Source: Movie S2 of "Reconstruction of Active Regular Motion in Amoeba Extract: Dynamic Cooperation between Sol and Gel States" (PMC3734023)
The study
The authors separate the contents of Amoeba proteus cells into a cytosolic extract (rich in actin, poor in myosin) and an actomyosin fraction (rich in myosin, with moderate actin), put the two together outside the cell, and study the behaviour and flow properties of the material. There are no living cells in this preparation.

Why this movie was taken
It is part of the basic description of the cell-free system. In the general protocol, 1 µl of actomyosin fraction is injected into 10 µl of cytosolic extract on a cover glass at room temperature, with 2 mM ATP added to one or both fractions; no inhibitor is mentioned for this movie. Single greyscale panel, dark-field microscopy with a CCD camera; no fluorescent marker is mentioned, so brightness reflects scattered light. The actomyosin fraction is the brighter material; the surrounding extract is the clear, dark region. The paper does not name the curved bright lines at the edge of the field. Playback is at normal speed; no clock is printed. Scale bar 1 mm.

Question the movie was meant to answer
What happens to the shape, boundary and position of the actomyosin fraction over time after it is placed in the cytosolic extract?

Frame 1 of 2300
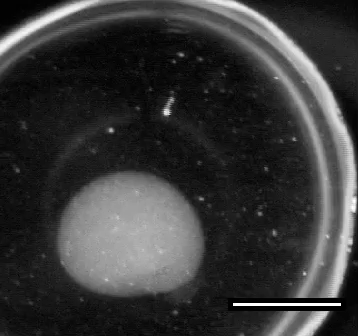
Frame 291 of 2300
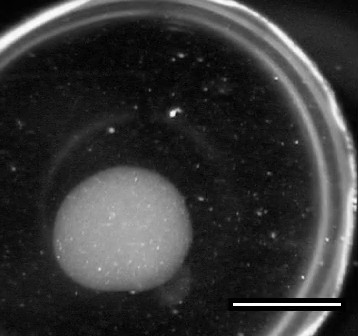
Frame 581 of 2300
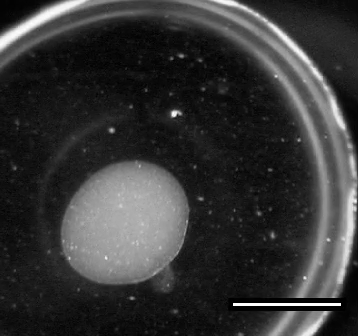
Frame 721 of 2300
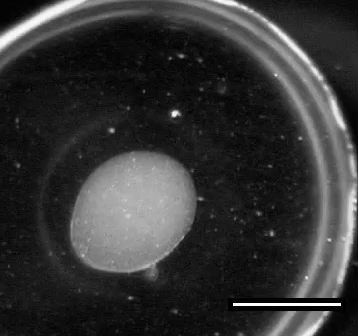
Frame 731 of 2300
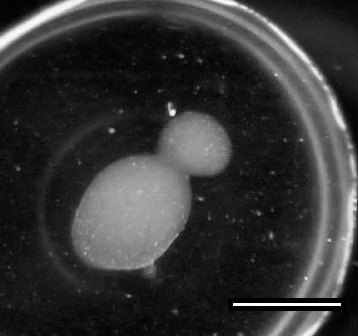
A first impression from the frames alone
Similar swelling time in each generation, but a shortening contraction-to-breach time. Seen: the original mass turns from swelling to contraction near frame 125. Lobe 1 opens about 725 and turns about 855 (roughly 130 frames). Lobe 2 opens about 1257 and stops swelling by about 1406 (roughly 150). Lobe 3 opens about 1619 and bulges anew from about 1740. Contraction onset to next breach takes about 600 frames for the original, 400 for lobe 1, then 95 (slow leak) to 210 (fast breach) for lobe 2. Inference: two clocks may operate. One is a fairly fixed delay after fresh material meets the actin-rich extract, perhaps the time to build a percolating actin network. The other is a rupture time that shortens with generation, lobe size or weaker gel. The notes describe each cycle but never compare their timing. With only four generations, and time zero for the original unknown, this is suggestive.

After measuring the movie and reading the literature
Similar swelling times, shortening waits before each breach
In one cell-free amoeba-extract movie, three successive blobs each swelled for roughly four seconds and the wait before bursting fell across three generations, but swelling also ended as the parent blob emptied, and a second preparation showed neither the same swelling time nor a steady shortening.

First, what is missing: no movie varies extract actin or drainage, and the one other informative preparation does not repeat the pattern (0 of 1). The claim therefore stays with one movie.

When the actomyosin fraction sits in actin-rich extract it rounds up, tightens, bursts and pours out a new body, which does the same. The first reader proposed that swelling lasts about the same time in each generation while the wait from contraction to bursting shortens.

The numbers mostly hold here. The original stops growing at frame 117, its start unseen. Three of four bodies have a timed opening: total area turns about 124, 110 and 102 frames later, while the lobes' own curves give about 125, 136 and 148. Particle flow changes from spreading to converging at about the total-area turns. The wait to the next breach is about 604, then 408, then 80-105 frames to a faint leak or about 225 to the fast breach. The last value is weak: lobe 2 loses under 4% of its area first.

The two-clock reading is undecided. For draining: 2 of 2 scored donors share a 44-frame half-time and are about 80% empty at the turn, close to the outcome the first reader named as refuting, and on projected area a no-delay model predicts peaks at 116 and 156 frames against 124 and 160. For a delay: the original swells with no donor in view; lobe 1 contracts away from its neck while the neck region still expands, so inflow had not ended; lobe 1 fits better with a delay; and on the volume proxy the no-delay model misses lobe 2 (204 against 160), though those fits are poor. One dark-field view cannot separate dilution, flattening and inflow.

In Movie S3 two swelling times are about 27 and 53 frames, and only 2 of 6 successive interval changes are shortenings (by eye, parentage approximate). Three independent waits would fall in decreasing order one time in six (inference). Movie S4 shows one rupture.

The source paper already plots these area curves (Fig. 1C), divides lobe 1 into stages (Fig. S4), and says that cycles of about 1-30 s differ between preparations and are similar within one. Only the comparison by generation is left. Cell blebs are known to stop expanding as cortex reforms (PMC4632591).

Seen: the timings, drainage and flow reversal. Untested: what sets them.

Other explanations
1) A delay of about 4 s while cortex or a contractile network forms at the extract (about 30%). For: lobe 1 contracts away from the neck before inflow ends, better lobe 1 fit and slight gain on the volume proxy, the original's swelling without a visible donor. Against: on the area proxy lobe 2 needs no delay; the two swelling times read in Movie S3 are 27 and 53 frames, so any delay is not fixed across preparations; the original's time zero is unknown; actin dependence untested.
2) Weaker or thinner gel ruptures sooner with generation. For: brightness falls from about 125 (original before breach) to 120 (lobe 1) and 110-115 (lobe 2), and lobe 2 hardly contracts. Against: brightness mixes thickness and scattering; lobe 2 lies close to the bright rim of the drop; strength not measured.
3) Chance in waiting times (part of the best explanation). Three unrelated waits fall in decreasing order one time in six (inference); only 2 of 6 interval changes in Movie S3 are shortenings.
4) Artefact of segmentation, compression or scaling (under 5% for the original and lobe 1): peaks agree across thresholds and with flow; keyframe jumps every 120 frames are much smaller. Lobe 2's area alone is less secure.

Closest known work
Nearest: PMC3734023 (source, opened): same data and stages, with area curves from which most of the timings can be read. Left as new: only the comparison by generation. PMC4632591 (opened): cell blebs stop expanding after about 10-30 s as an actin cortex reforms, then retract over 1-2 min; same order of events, but membrane-bound and without a chain of generations. PMC4709586 (opened; same group): lipid-enclosed amoeba actomyosin droplet deforms as a Poisson process; a lead for chance timing, but driven by bundles, not rupture. PMC12139798 (opened): blebs in actomyosin liposomes start by cortex rupture or detachment; no successive waits in the passages read. Six searches found no paper on waits across generations in this system.

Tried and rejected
Label propagation and early background masks failed for lobes 2 and 3 (the rim joined the mask, markers jumped); a check replaced them, and checks are kept only for the lobe 2 plateau time and for brightness. The lobe 2 own-area maximum in a check was rejected for drifting borders. Integrated scattering was not used as mass because it rises and falls with area. Lobe 3's own peak is reported but given little weight, because a slow leak merges with the fast breach. Mass balance in Movie S3 was not tried: its bodies look saturated and overlap. Not possible here: changing extract actin or injected volume, and scoring many preparations.

